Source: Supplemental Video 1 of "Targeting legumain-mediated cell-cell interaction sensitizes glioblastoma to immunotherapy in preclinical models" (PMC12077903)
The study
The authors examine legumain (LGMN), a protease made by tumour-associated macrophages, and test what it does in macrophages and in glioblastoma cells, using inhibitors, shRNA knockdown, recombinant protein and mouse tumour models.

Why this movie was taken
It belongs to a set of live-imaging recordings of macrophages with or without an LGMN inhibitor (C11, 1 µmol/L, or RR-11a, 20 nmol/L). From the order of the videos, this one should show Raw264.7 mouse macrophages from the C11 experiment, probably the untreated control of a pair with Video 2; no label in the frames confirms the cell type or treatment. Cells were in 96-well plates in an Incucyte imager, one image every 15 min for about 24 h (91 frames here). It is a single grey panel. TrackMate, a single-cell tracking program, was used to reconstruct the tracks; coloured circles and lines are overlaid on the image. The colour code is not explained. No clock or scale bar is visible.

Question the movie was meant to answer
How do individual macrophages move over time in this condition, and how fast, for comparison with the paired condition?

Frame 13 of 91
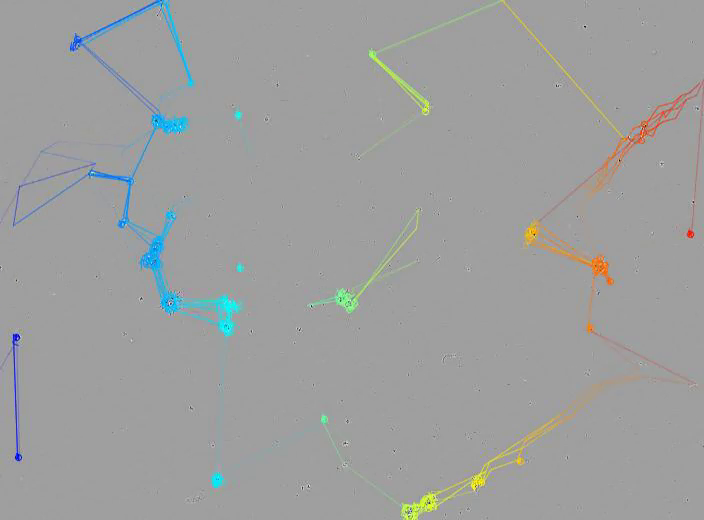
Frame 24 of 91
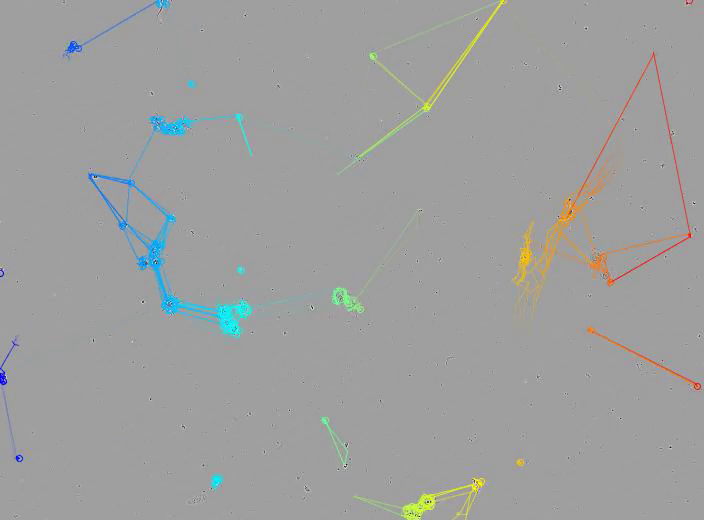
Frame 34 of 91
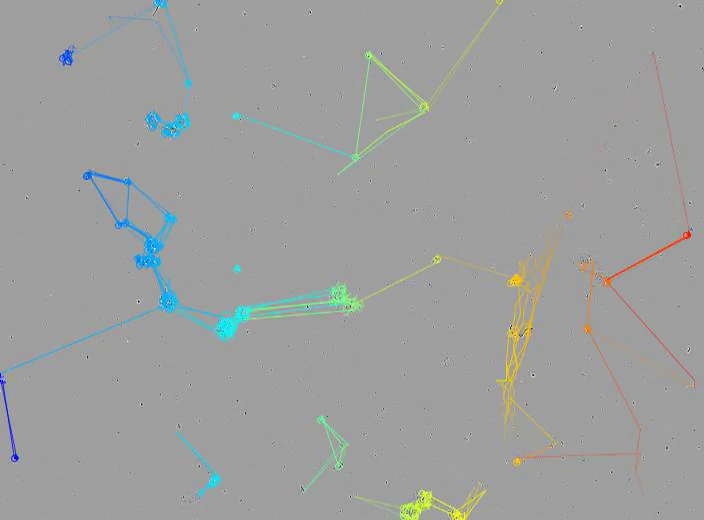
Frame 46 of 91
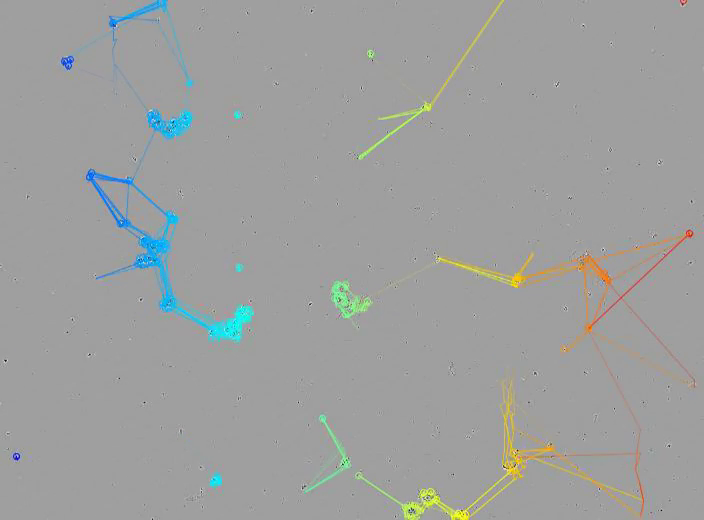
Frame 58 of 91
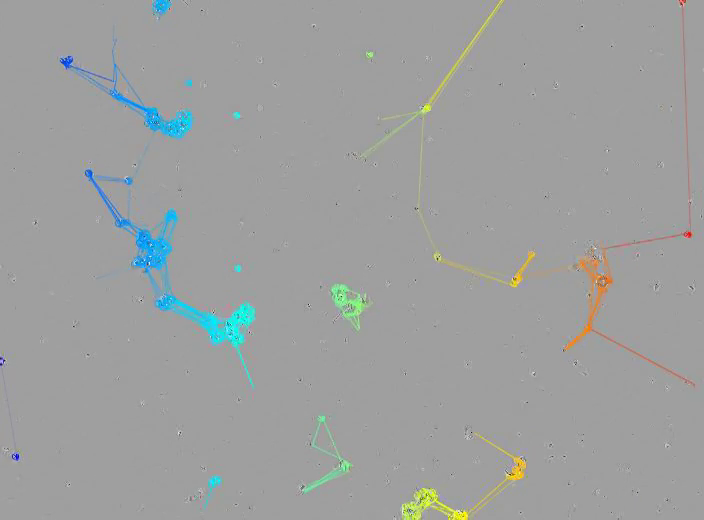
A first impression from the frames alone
Two independent movers pass or reach the same small stationary object, and the persistent runner stops exactly on it. Seen: a single-ring spot sits here from frame 1. The early mover goes close by it and pauses a few percent of the field width away (frames 8-13). Hours later the runner passes a larger neighbour without stopping, then travels almost straight to this spot and stays, with detections becoming denser there. Inference: the runner may have homed on a dead cell, debris or a signalling cell and stopped to engulf or adhere to it, so the stop may depend on what the object is rather than on contact alone. Established: macrophages follow find-me signals and can slow while engulfing. With only two paths, coincidence remains likely.

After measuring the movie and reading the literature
Moving macrophage halts on a small stationary speck
One crescent-shaped moving object, probably a macrophage, passed a neighbour without stopping, then met a small immobile speck and stayed on it for about 11 hours, but its path was not consistently aimed at the speck, so chance collision fits better than homing.

Tests that the homing claim needs come first. Engulfment could not be tested: there is no overlay-free image or label, and the runner hides the spot after frame 46. Aim was tested and came out mostly against homing. Whether the object's identity matters was not testable.

What is seen is one runner and one spot. The spot is a single-ring object that stays within a few pixels of one place until the runner arrives. The runner is not just a coloured track: beneath the overlay is a dark U-shaped arc about 20 px wide, convex edge forward, which resembles a crawling fan-shaped cell. That identity is inferred. It touches a yellow neighbour around frames 29-31 and continues. At frames 45-48 it overlaps the spot, turns, and slows from about 14 to under 1 px per frame; it is there at frame 91, about 11 h later. So the runner stopped at 1 of 2 contacts, and 1 of 2 movers that came near the spot stopped on it. The early mover passed at about 20 px without slowing and halted about 48 px away.

The runner's angle to the spot did not shrink steadily: 15 degrees around frames 30-34, 32 degrees in 36-40, 49 in 40-44. It was still 16-19 px off course just before contact. On the other side, the projected miss did fall from 115 px to 34 px and then below 20 px, so weak or very short-range attraction is not excluded.

Chance is substantial: 13% of random positions lie within 5 px and 25% within 10 px of some persistent object; the stop lies 3.6 px from one. Across three movies, 3 of 7 halts by 5 movers were beside a lone speck and 2 of 7 seemed to be in open ground. The halts were chosen by eye after the fact, and the Video 4 position is uncertain by over 10 px. Jumps of 30-40 px per frame in two movers leave passive drift and snagging open.

Supplemental Figure 1 plots only track speed for this experiment. The nearest opened paper, PMC8963880, describes macrophages sampling stationary targets by random movement; homing and slowing at targets are also published. What remains is a single unlabelled arrest, best read as a chance collision followed by a stop of unknown cause.

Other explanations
(1) Short-range homing, then adhesion or engulfment, about 14%. For: falling projected miss; final turn in frames 45-47; arrest here but not at the earlier neighbour; two similar halts elsewhere. Against: angles to the spot do not shrink steadily; the early mover passed at about 20 px without slowing. Engulfment could not be tested: no overlay-free image or label. (2) Passive drift or rolling of a loose cell, clump or debris that snags, about 15%. For: jumps of 30-40 px per frame with long pauses in the early mover and the Video 4 mover. Against for the runner: fairly steady movement, lasting arc shape with convex side leading, curved path, while the lone spot does not shift. Flow was not measured. (3) Internal stop (division, rounding, death), spot incidental, about 8%. For: 2 of 7 halts seem to be in open ground. Against: no clear division; the arc is still visible at frame 91. (4) Overlay artefact, about 3%. Long straight links are linking errors and future tracks are drawn ahead of objects, but the arc itself moves and stops in the pixels.

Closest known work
Nearest opened: PMC8963880, mouse BMDMs that move at about 0.6 um/min, largely at random, and so sample dead cells and beads, some filmed on an Incucyte S3. Same: a moving macrophage meeting a stationary target. Differs: 3D gel, labelled targets, populations. PMC3305454 (opened): macrophages home on, accelerate toward and engulf Candida, 1-min imaging; here no acceleration or engulfment is shown. PMC7262594 (opened): fly macrophages migrate to and envelop corpses, sometimes remaining stationary while drawing debris in. PMC6516643 (opened): fly macrophages slow among uncleared apoptotic cells, at population level. PMC13117700 and PMC4398973 (not opened, search abstracts only): needle-directed membrane extension coupled to migration; hemocyte repulsion on collision. Left as new: only a single unlabelled 11 h arrest beside a speck.

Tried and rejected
Large dark-component tracking found nothing, even the visible runner; insensitive, discarded. First persistence map used wrong coordinates for Videos 4 and 17, giving 19 and 21 px stop distances; rerun with corrected coordinates read from the crops gave 6 and 7 px. Automated distances at open-ground halts and along the runner path were contaminated by overlay lines; not used. Following the spot's dash under the runner failed. Duplicate frames: none, minimum mean frame difference 0.69.

